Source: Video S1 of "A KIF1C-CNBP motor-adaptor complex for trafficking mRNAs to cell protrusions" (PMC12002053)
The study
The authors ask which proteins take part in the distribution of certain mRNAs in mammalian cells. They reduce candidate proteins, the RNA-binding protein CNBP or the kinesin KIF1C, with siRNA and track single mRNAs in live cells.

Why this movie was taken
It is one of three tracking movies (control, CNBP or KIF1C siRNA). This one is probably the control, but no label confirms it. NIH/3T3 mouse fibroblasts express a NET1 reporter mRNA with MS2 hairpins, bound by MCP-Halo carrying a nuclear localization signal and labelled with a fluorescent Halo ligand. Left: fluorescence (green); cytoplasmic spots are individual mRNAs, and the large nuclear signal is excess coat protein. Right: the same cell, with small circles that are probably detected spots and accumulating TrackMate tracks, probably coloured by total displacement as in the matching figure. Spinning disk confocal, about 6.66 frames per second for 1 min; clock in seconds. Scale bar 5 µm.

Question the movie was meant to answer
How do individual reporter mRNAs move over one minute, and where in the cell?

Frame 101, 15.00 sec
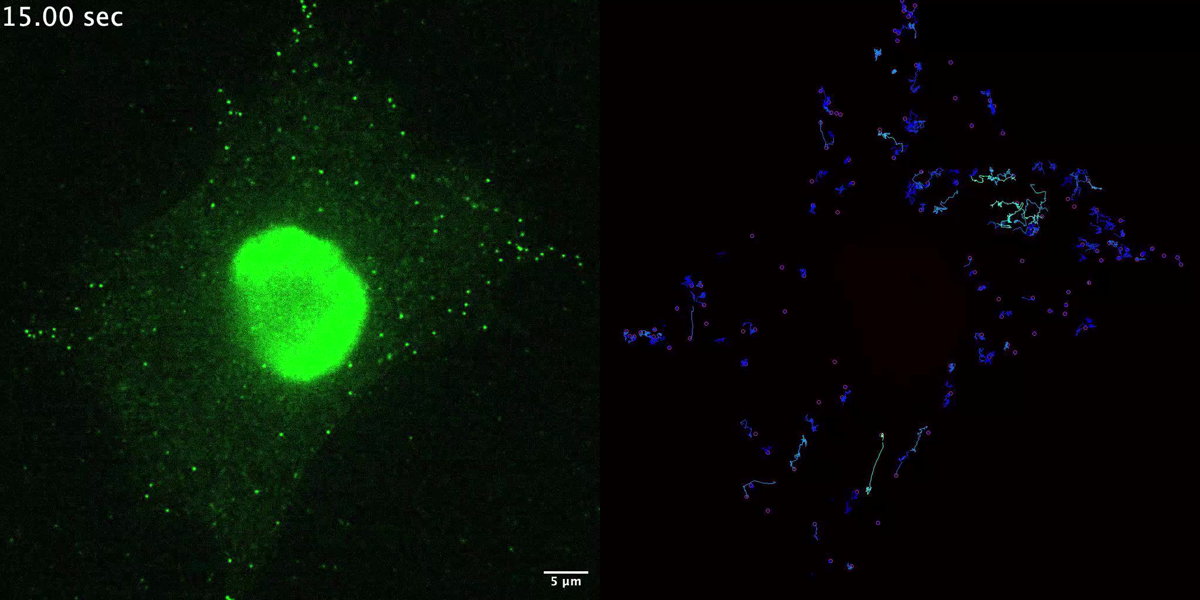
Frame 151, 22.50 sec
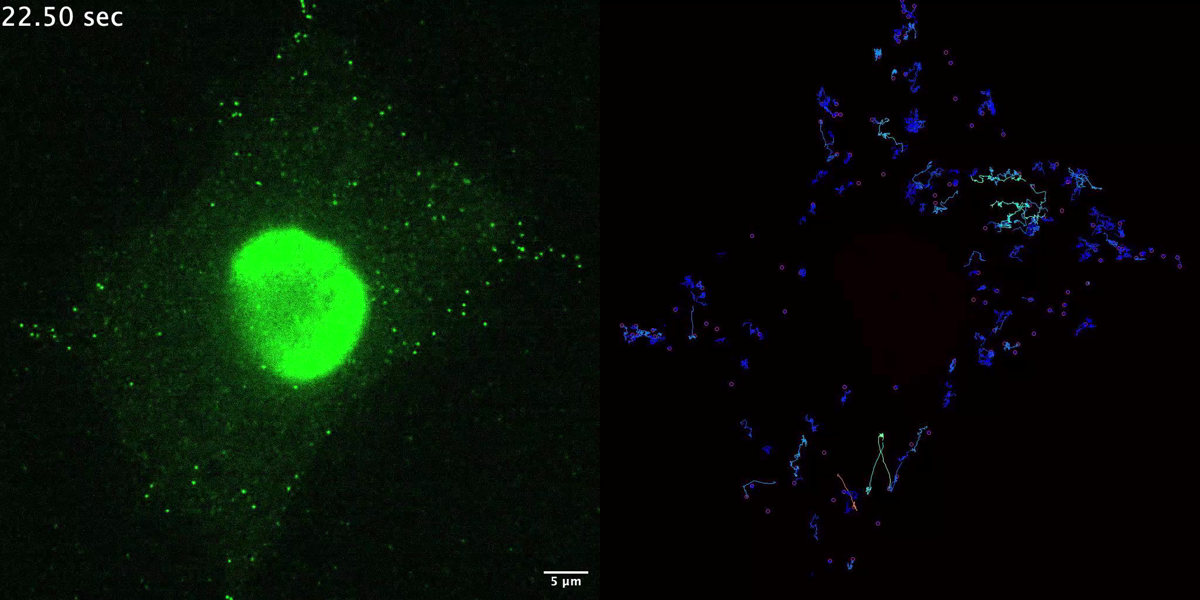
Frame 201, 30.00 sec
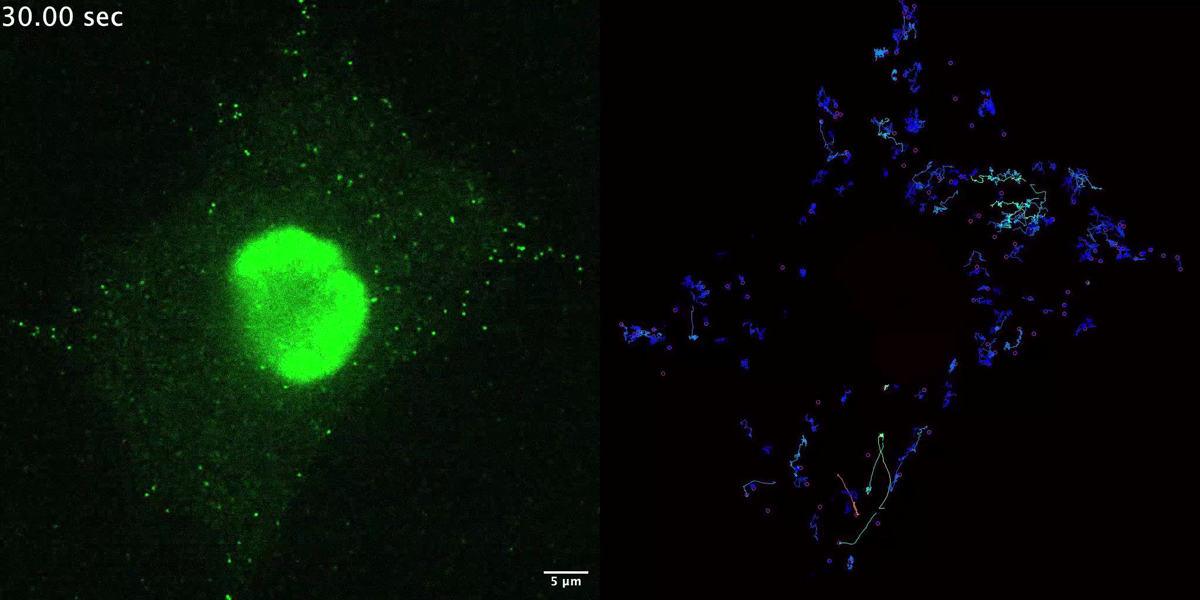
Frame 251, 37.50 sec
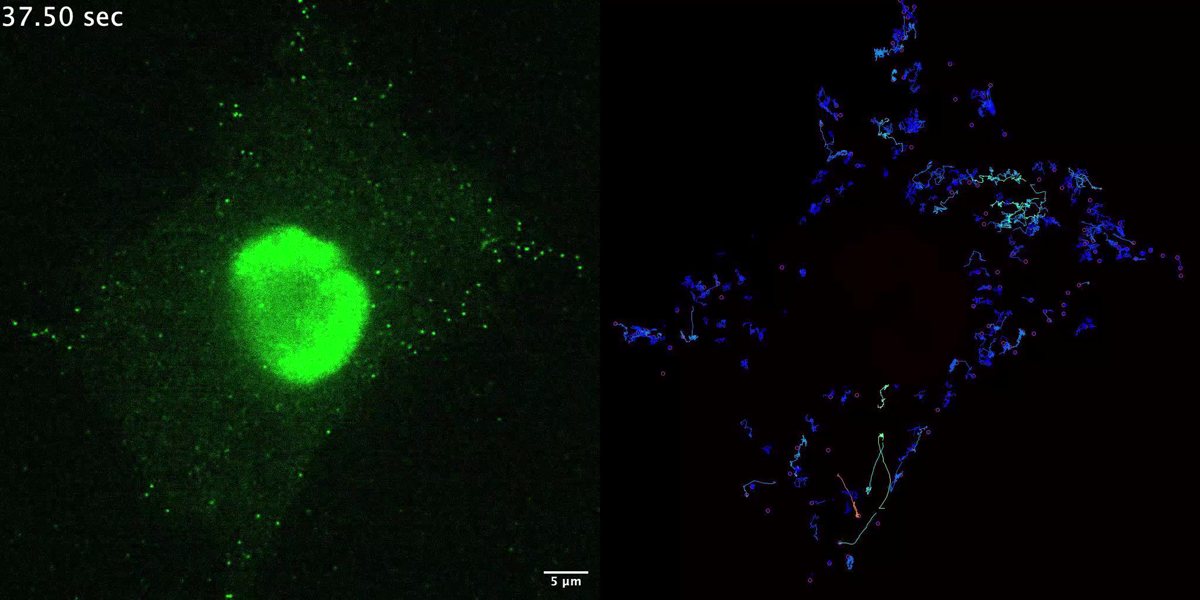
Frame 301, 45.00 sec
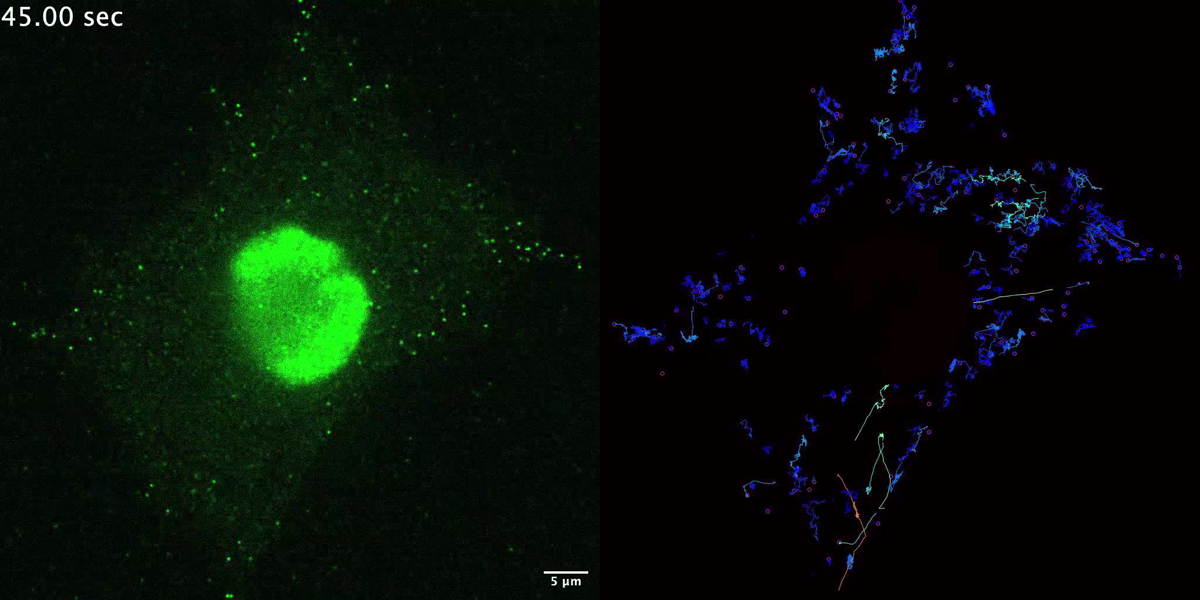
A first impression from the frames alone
One mRNA runs inward, pauses about 8 s, returns outward on a different line, then parks. Frames and notes: the overlay draws a V in this extension. A roughly 6 µm inward leg (9.3 to 11.4 s) and a roughly 13 µm outward leg (19.7 to 26.2 s) share an inner apex but follow different lines, ending in a small sideways jog and a long halt. Inference: one RNA-protein particle may carry or recruit opposing motors and change microtubule at the pause. In that case the inward run may be a return to a loading or switching site rather than failed transport. Known from other work: KIF1C and dynein can be linked through HOOK3.

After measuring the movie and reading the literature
One mRNA travels in, pauses, out, then stops
In one control fibroblast a single messenger RNA spot ran about 6 µm toward the nucleus, hovered for 8 seconds, ran about 13 µm back out along a different line and then stayed fixed for at least 33 seconds; the paper's Figure 4A plots this trip as separate tracks and the passages we read do not remark on it.

What cannot be tested comes first: these movies carry no motor, microtubule or inhibitor information, so the proposed mechanism is untested, and the event is 1 RNA in 1 cell.

The described movement is there. In the lower extension a bright RNA spot leaves a loosely confined site at frame 62, runs 6.1 µm toward the nucleus in 2.1 s, hovers for 8.4 s, then runs about 12.8 µm outward, jogs sideways and stops. I followed it independently of the overlay. It was detected in every frame of the pause; at the close pass near 22 s the neighbour stayed resolved and stationary; consecutive frames 146-174 show one spot. The legs lie up to 2 µm apart. The hook drawn mid-run is a linking error, the later jog is real. The two stops differ: at the apex the RNA wanders (MSD at 3 s 0.049 µm²), while the final halt (0.0017) is as still as spots on glass. Calling that anchoring is inference.

Some measurements cut the other way. A faint satellite sits beside the RNA before departure. Brightness, steady until frame 156, then falls about 40% in about 4 s; only 2 of 21 control spots fell as much. Loss of dye, a change of height or loss of a second RNA are possible; no separating spot is seen. Reversal did not recur: of 3 long inward runs that could be followed, only this one was followed by a long outward run, and none of 10 followed outward runs turned inward. Chance predicts 0.06 outward runs after this inward run, but the event was picked after being seen.

Motor transport in both directions, probably dynein then kinesin, is the likeliest reading: the outward speed is near the 2.6 µm/s of KIF1C with this reporter class, and KIF1C, HOOK3 and dynein form a complex that sometimes reverses. Kinesin on antiparallel microtubules and organelle hitch-hiking remain open. Return to a loading or switching site has no support.

In print, Figure 4A siControl is this movie rotated by 90 degrees with the same V, so the movie is the control. The trip is drawn as separate tracks, and the passages found and Figure S4 score only displacement and linearity. MAP1B mRNAs were already reported to go back, pause and progress again, and the earlier KIF1C paper proposes back-and-forth motion through Hook3 and dynein.

Verdict: a real single event, a new example of a known behaviour.

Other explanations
(a) Kinesin alone on antiparallel microtubules: fits the two different lines; not excluded; about 20%.
(b) Hitch-hiking on an organelle, or moving microtubules: not testable here; about 15%.
(c) Identity swap. Against: 57/57 detections at the pause, resolved neighbour at the close pass, continuous frames 146-174. For: a satellite at frames 127-134 and the 40% dimming after frame 156. About 5%.
These three and the best explanation (60%) are treated as exclusive.
Separate question, co-carried opposing motors or two independent engagements: cannot tell. 0.06 outward runs were expected by chance in the 47.6 s after this inward run, but the event was chosen after it was seen and the other followed runs show no reversal.
(d) Drift or overlay artefact: excluded for the main trip; true only for the hook at (280,507).

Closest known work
Nearest: PMC11275710 (opened): single endogenous MAP1B mRNAs in U2OS cells occasionally moved back toward the nucleus, then progressed again to the cell edge, with pauses. Same behaviour; differs in mRNA, cell type and proposed motor (kinesin-1). Left as new: one example for a KIF1C-pathway reporter in NIH/3T3, with two measurably different lines and a glass-like final halt.
PMC8594469 (opened): same kind of reporter in NIH/3T3; KIF1C co-transport outward at 2.6 µm/s; its discussion already proposes back-and-forth motion through Hook3 and dynein to fetch more mRNA. The passages found did not show one RNA doing both.
PMC11996680 (opened): dynein-HOOK3-KIF1C complexes in vitro, 1.5% direction switches; no RNA.
PMC6584639 (opened): KIF1C loss reduces vesicle transport in both directions; vesicles, not RNA.
PMC9804286 (opened): beta-actin mRNA directed runs in neurons, including retrograde.
PMC10662051 (not opened, abstract): vesicles with dynein and kinesin-3 show runs, pauses and reversals without regulators.

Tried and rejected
Automatic run counting with radial direction: 10 main-movie tracks were flagged with inward and outward runs, but nearly all legs were near the 1.3 µm threshold; the one with longer legs (track 689) is a fairly straight path past the nucleus. Only track 681, this RNA, has reversed legs over 2.5 µm. Run rates (23.7 against 7.2 and 7.8 per 1000 track-seconds) come from one cell each with a fixed threshold, so I do not use them. Ends of the other four main-movie inward runs: two stop beside the nucleus, where my mask cuts the track, two in a crowded area, so return could not be scored. Brightness as an identity test (the script stopped with an error after 21 control spots) supports one spot up to frame 156 and is ambiguous after it. Overall spot brightness is ordinary: 58% of other spots were dimmer during the pause, 25% during the halt, so it neither proves nor excludes a single mRNA.

